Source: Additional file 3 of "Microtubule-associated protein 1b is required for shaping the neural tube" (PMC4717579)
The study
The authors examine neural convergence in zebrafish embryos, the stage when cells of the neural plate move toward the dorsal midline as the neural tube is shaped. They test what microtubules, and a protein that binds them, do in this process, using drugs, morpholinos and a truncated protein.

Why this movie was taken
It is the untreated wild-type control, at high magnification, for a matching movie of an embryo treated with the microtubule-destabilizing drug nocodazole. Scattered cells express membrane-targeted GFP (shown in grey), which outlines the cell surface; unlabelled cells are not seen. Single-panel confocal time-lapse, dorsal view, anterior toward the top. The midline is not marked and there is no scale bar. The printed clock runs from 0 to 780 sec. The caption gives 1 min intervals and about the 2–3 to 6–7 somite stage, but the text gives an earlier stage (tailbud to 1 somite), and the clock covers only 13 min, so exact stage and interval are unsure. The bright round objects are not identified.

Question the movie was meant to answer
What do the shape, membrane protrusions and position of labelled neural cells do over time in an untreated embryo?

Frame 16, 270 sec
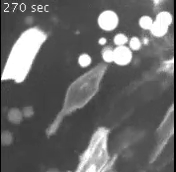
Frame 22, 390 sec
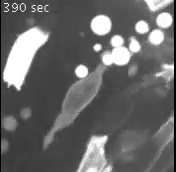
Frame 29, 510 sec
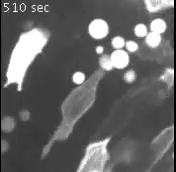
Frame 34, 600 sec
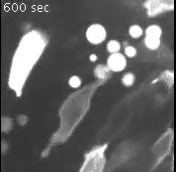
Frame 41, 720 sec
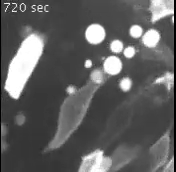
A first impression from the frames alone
The sphere at the isolated cell's anterior end gives way to a dim, textured body while the cell stays against it. Seen: from about 210 sec a faint halo grows beside the smaller saturated sphere. By 450 sec half the body is dim, and at 540-630 sec only a small bright remnant lies between it and the large sphere. By 690 sec mostly a grey, grainy disc remains, while the large sphere stays saturated. The cell's anterior taper abuts this site throughout. Established: embryonic epithelial cells can engulf dying-cell fragments, and many GFP variants dim at acid pH. Inference: the neural cell may be holding, engulfing or degrading debris. A simpler reading is that a dim, deeper sphere slides into the place of a bright one leaving the focal plane. The notes treat the spheres mostly as glare and drift markers and do not describe this change.

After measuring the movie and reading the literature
Bright sphere replaced by a dimmer neighbouring one
Next to one neural cell in a zebrafish embryo, a glowing ball seems to fade into a dim one; this is more likely two neighbouring balls changing places in the imaged layer than the cell eating debris, but without depth data it cannot be proved.

The decisive test, an unsaturated z-stack, does not exist, so the cause of this change is untested. What follows concerns 1 event beside 1 cell.

Mosaic membrane-GFP zebrafish neural plates contain bright round bodies, probably fragments of labelled cells. The first reader saw one of these, at the anterior tip of a converging cell, give way to a grey grainy disc, and suggested that the cell might be engulfing it.

The replacement is real. The small sphere's saturated area falls from 91 pixels at frame 12 to 43 at frame 29 and none at frame 36, leaving a grey disc to the end.

The geometry argues against one body simply fading. The grey material starts as a cap beside a still convex white disc, its brightest part about 8 pixels from the white centre. It is not glare: four pixels from saturation it reads 140-201, against 80 beside an isolated sphere. White and grey parts follow different paths, and the grey does not fall while the white area is being lost. I favour two neighbouring bodies exchanging places in the imaged layer, at about 65%.

Neighbours support this. One isolated sphere loses all saturated pixels at frames 39-41 and partly regains them, and another brightens from grey to white. In additional file 9, 10 of 17 round bright tracks that ended faded through grey, and one body there turned white, ringed, grey and vanished with no labelled cell touching it.

Several results go the other way. The grey disc itself fades late, from about 220 at frame 36 to 157 at frame 44, which axial exit, bleaching and quenching would all predict. It persists far longer than the fades in file 9 and never leaves. Seven of the 17 tracks did not fade, and that measure cannot separate sideways from axial loss. Model fits could not tell one body from two, and the patchy texture at frames 27-36 keeps a single rotating, uneven body possible.

Nothing shows uptake: no cup or enclosing membrane, and the taper runs past the disc. Contact in one flat image is not contact in depth. Engulfment by this cell stays possible at about 5-7%.

The passages found in the source text do not mention these bodies; Fig. 8a control panels show similar ones without comment, and Figs 3 and 7 are fixed tissue. The nearest opened paper reports engulfment by zebrafish surface epithelium with visible cups. Uptake by neural plate cells would be new, and is not shown here.

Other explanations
1) One patchy body with an off-centre bright part that rotates or tilts (about 20%). FOR: granular mixed texture at frames 27-36; 1 small sphere with a bright off-centre spot in additional file 4. AGAINST: the grey cap begins outside the white disc's outline.
2) Engulfment with acid quenching or degradation by the spindle cell (about 7%). FOR: the cell tip abuts the site throughout; the disc fades late; zebrafish surface epithelium engulfs apoptotic cells. AGAINST: no fall in grey while the white area was lost; no cup or vesicle; the taper runs past the disc; bodies fade without a labelled cell touching (1 clear case). An unlabelled phagocyte cannot be excluded.
3) Rupture or loss of content from a dying fragment (about 5%). FOR: saturated pixels fall from 43 to 5 between frames 29 and 31. AGAINST: the offset grey body was present from frame 12.
4) Bleaching or display change (about 3%). FOR: late fading of the disc, with background also down from 64 to 59. AGAINST: the large sphere and the lower-right sphere stay saturated, although clipping would hide modest bleaching.

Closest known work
Nearest opened: PMC13522565. Same: early zebrafish embryo, membrane-marked dying cells imaged live. Different: surface epithelium, induced and identified apoptotic targets, visible phagocytic cups and phagosomes; here a neural cell, unidentified bodies, no cup. What would be left as new is uptake by a converging neural plate cell, and that is not shown.
PMC6695441 (opened, passages): normal tissue cell lines engulf dead cells in culture.
PMC12509490 (opened by keyword): zebrafish neural plate protrusions; no match for debris, apoptosis or engulfment.
Abstracts only: PMC4553390 (microglia in zebrafish spinal cord), PMC8085119 (mouse blastomeres).
In 7 searches no paper was found on neural plate cells engulfing debris during zebrafish convergence; a limited search.

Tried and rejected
One- versus two-disc fits: contaminated by neighbouring spheres and cell taper, not used. Component dim-core measure: merged with the taper at frames 19-31, replaced by distance-from-saturation measures. Automatic large-sphere tracking drifted at frames 5-10; hand-set centres used later. Single-sphere tracker in file 9 began on background, valid only for frames 39-48, checked by eye. My first claim that the grey level stays flat or rises was too strong: a check shows late fading. The glare explanation of the grey cap was tested and rejected.

